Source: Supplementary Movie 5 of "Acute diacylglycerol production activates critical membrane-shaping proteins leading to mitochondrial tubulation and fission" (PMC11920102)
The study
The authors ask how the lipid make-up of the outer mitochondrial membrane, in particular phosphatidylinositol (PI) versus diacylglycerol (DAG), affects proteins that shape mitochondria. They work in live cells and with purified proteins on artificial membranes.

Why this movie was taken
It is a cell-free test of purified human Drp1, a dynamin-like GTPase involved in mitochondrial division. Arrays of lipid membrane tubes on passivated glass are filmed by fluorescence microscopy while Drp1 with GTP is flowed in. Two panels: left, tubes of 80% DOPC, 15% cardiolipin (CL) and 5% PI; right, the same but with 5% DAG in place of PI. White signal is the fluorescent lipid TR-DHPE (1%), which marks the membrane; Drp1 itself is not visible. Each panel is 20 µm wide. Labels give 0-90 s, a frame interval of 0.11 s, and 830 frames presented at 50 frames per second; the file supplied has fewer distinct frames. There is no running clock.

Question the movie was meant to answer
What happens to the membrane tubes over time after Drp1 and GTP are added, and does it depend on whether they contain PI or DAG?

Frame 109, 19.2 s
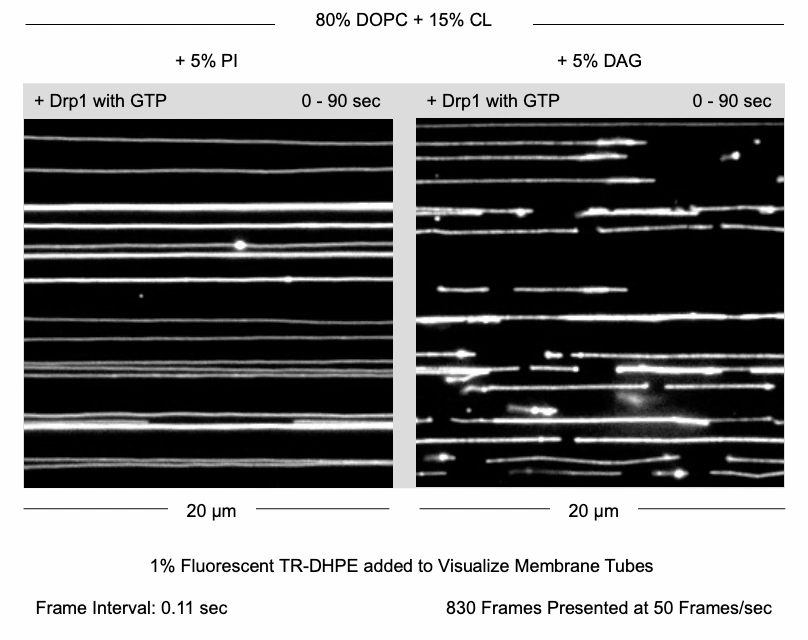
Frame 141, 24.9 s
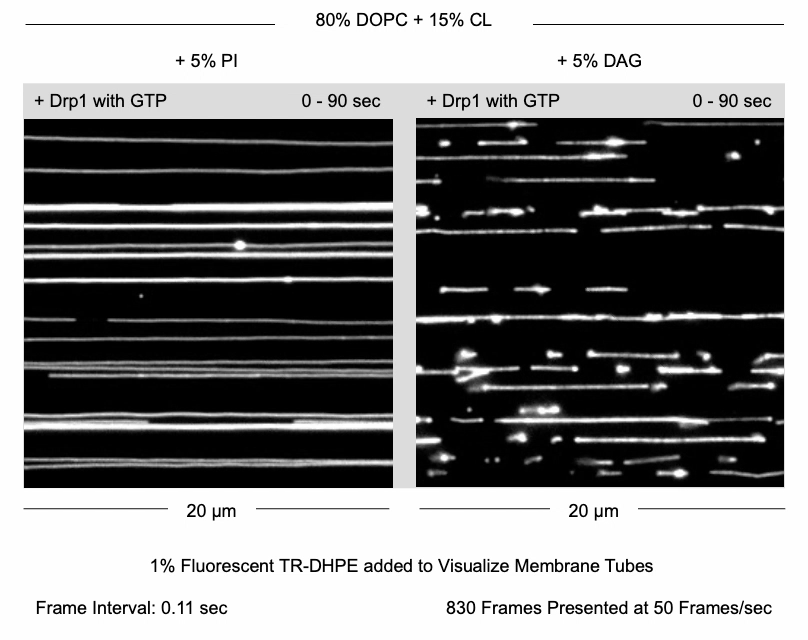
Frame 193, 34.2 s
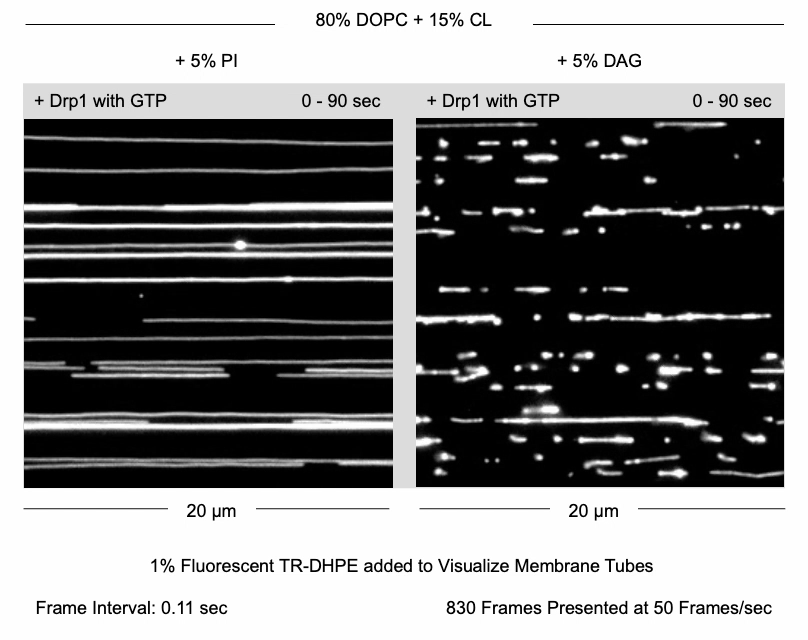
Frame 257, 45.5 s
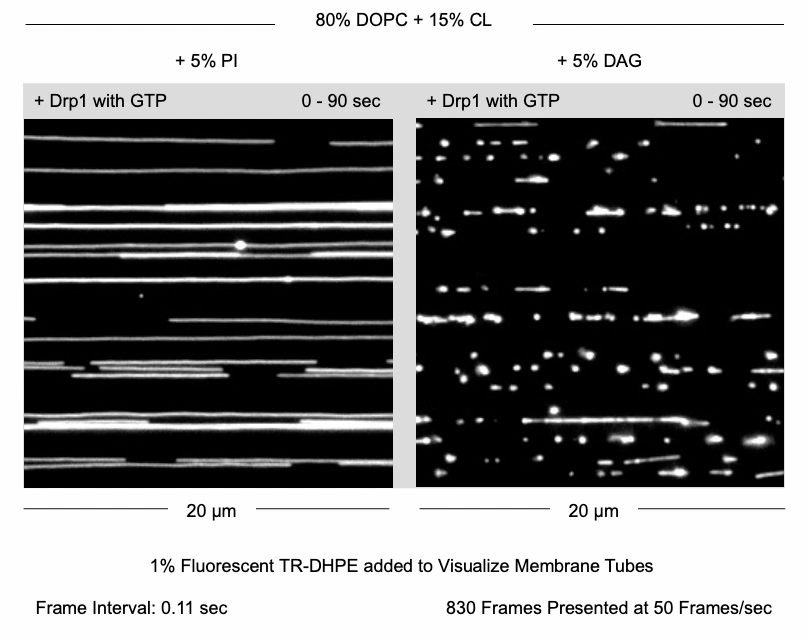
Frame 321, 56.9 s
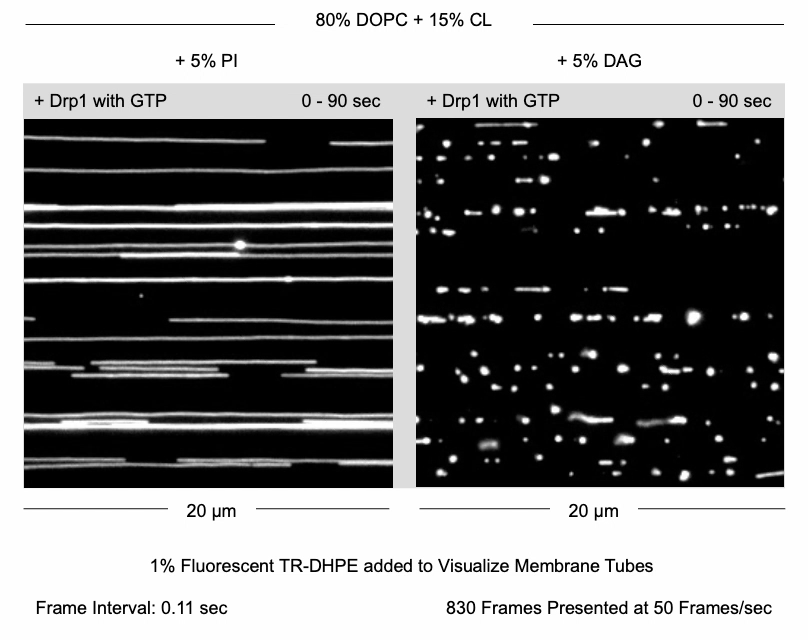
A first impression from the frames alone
Recoiled lipid stays bunched near DAG ends but spreads along PI tubes, perhaps an indirect readout of an unlabelled Drp1 coat. Seen: after long recoils, DAG tubes carry a bright thick stretch at or just behind the tip while the rest stays narrow (12.8-20.5 s). Shortening PI strands mostly keep clean ends and brighten along their length. Known: in a bare fluid tube, excess lipid should flow and even out the radius. Inference: Drp1 collars on DAG tubes may fix the radius or block lipid flow. Counterexamples and alternatives: one PI end thickens at 90 s, DAG recoils are faster, and some DAG thickening may be a folded loose tail.

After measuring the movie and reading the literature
Longest recoils leave folded loose membrane tails
After Drp1 cuts DAG-containing membrane tubes, the bright ends left by the four longest recoils look like loose tails folded back beside the tube rather than lipid dammed up by a protein coat; most smaller bright ends were not classified.

The tests that would settle cause, cutting without Drp1, labelled Drp1 on the same ends and FRAP, cannot be done from this file, and no other movie repeats the assay. One general test failed to support my reading: among DAG ends, thickness does not track sideways motion (correlation 0.01).

The first reader's observation is real in this pair of fields. Thick ends (above 1.3 times the strand behind) make up 37 of 63 grouped DAG ends and 0 of 44 PI ends. Two late PI lens shapes are exceptions by eye.

The proposed cause, a Drp1 coat that stops lipid spreading, is not what the four largest DAG recoils show. Off-axis tails are seen on three of the four rows. All four thick zones move sideways by 0.5-1.15 pixels, against 0.03-0.12 for thin tube on the same row. In one, row 180, the thick zone drops from about 3.4 to 1.25 times the original brightness as material drifts away, while the tube below stays whole. That membrane was a separate strand beside the tube. I put a folded loose tail at about 85% for these four. The six other DAG gaps above 3 um were not classified.

Brightness 4-8 um behind these tips is 1.08-1.33 times the original at four seconds, while one intact row does not brighten. This argues against a complete block to lipid flow, not against friction, and other cuts may contribute.

Why PI differs is unknown. PI ends shorten in small steps, stay in line and their strands brighten along their length. Recoil size is a weak explanation: medians are 1.11 and 1.17 um, and gaps above 3 um are 10 of 76 for DAG and 1 of 11 for PI; that one PI gap has clean ends. Surface hold, flow and reaction stage remain open. At ten minutes the paper's own PI fragments also look thick (Fig. 4b).

Seven of the 37 thick DAG ends barely move, and one spot grows over about five seconds just inside its tip. These could be tube bulging between Drp1 scaffolds, which would fit the paper's labelled-Drp1 data and an earlier statement that dynamin constrictions bulge their neighbours. A coat acting as a diffusion barrier is shown for endophilin, not here.

Fig. 5a displays the asymmetry without, in the passages found, discussing it. The paper measures the Drp1 coat directly, so an indirect readout adds little.

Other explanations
(1) Drp1 collars block lipid flow and trap a swollen end: about 5% as main cause of the four long zones; about 45% for the stationary spots (7 of 37). Against, long zones: sideways motion and loss of one zone with the tube intact. Also against a complete block: at 3.9 s, strands 4-8 um behind the four tips are at 1.08-1.33x, while one still-intact row stays at 0.90-0.95x over frames 89-110. Caveats: one control row, other cuts, and the rise is fairly flat with distance, so its source is not shown. For: banded tubes; row 355 spot growing from about 1000 to 1400 units over frames 80-110; Drp1 foci dim the tube in the paper.
(2) Longer recoil alone makes the tails: about 50% contributory, lowered because gap-size medians match and the one PI gap above 3 um (row 369) keeps clean ends, n=1. Some short DAG cuts also have clean ends (row 439, frame 76: 1.00-1.03).
(3) Weaker surface hold or buffer flow in the DAG field: about 50% contributory, untested.
(4) Stage of the reaction rather than lipid: about 40% contributory. At 10 min, PI fragments at 15% CL in Fig. 4b also look thick and irregular.
(5) Saturation, bleaching, duplicate frames: under 5%.
(6) Two overlapping tubes: explains thick steps in PI rows 206 and 254, not the four isolated DAG rows.

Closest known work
Nearest: PMC6281616 (opened by passages): EHD1 on tube templates; states that a dynamin constriction bulges adjacent regions because membrane area is conserved, and that lipids still diffuse; notes loss of tension after a first cut. Same kind of bulging; differs in protein and lipid. Left as new: only that some DAG cut ends carry stationary spots and none of the counted PI ends does, and the tail reading of four long recoils.
PMC11920102 (source, opened): same experiment; coat and constriction measured; end shape not discussed in passages read.
PMC6286342 (opened by passages): Drp1 with GTP cuts cardiolipin tubes, including tubes in solution; no PI/DAG comparison, no end thickening in passages read.
PMC5576516 (opened by passages): endophilin scaffold is a lipid diffusion barrier on tubes; same proposed mechanism, different protein.
PMC13534707 (opened by passages): Vps1 constricts and cuts similar tubes; no end bunching in passages read.

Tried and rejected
Against or inconclusive for my reading: thickness-jitter correlation 0.01 and jitter in thin DAG ends; 7 of 37 thick ends nearly still; recoil-size medians equal and large-gap shares similar; one 3.1 um PI gap with clean ends; a stub that does not fit a tip hairpin. The event list (21 PI, 23 DAG edge events) mixed in later cuts and did not give a size-matched test. Movies 11 and 12 are EndoB1 bilayer tests and not controls. Searches for recoil or stick-slip of cut tubes gave no direct match.

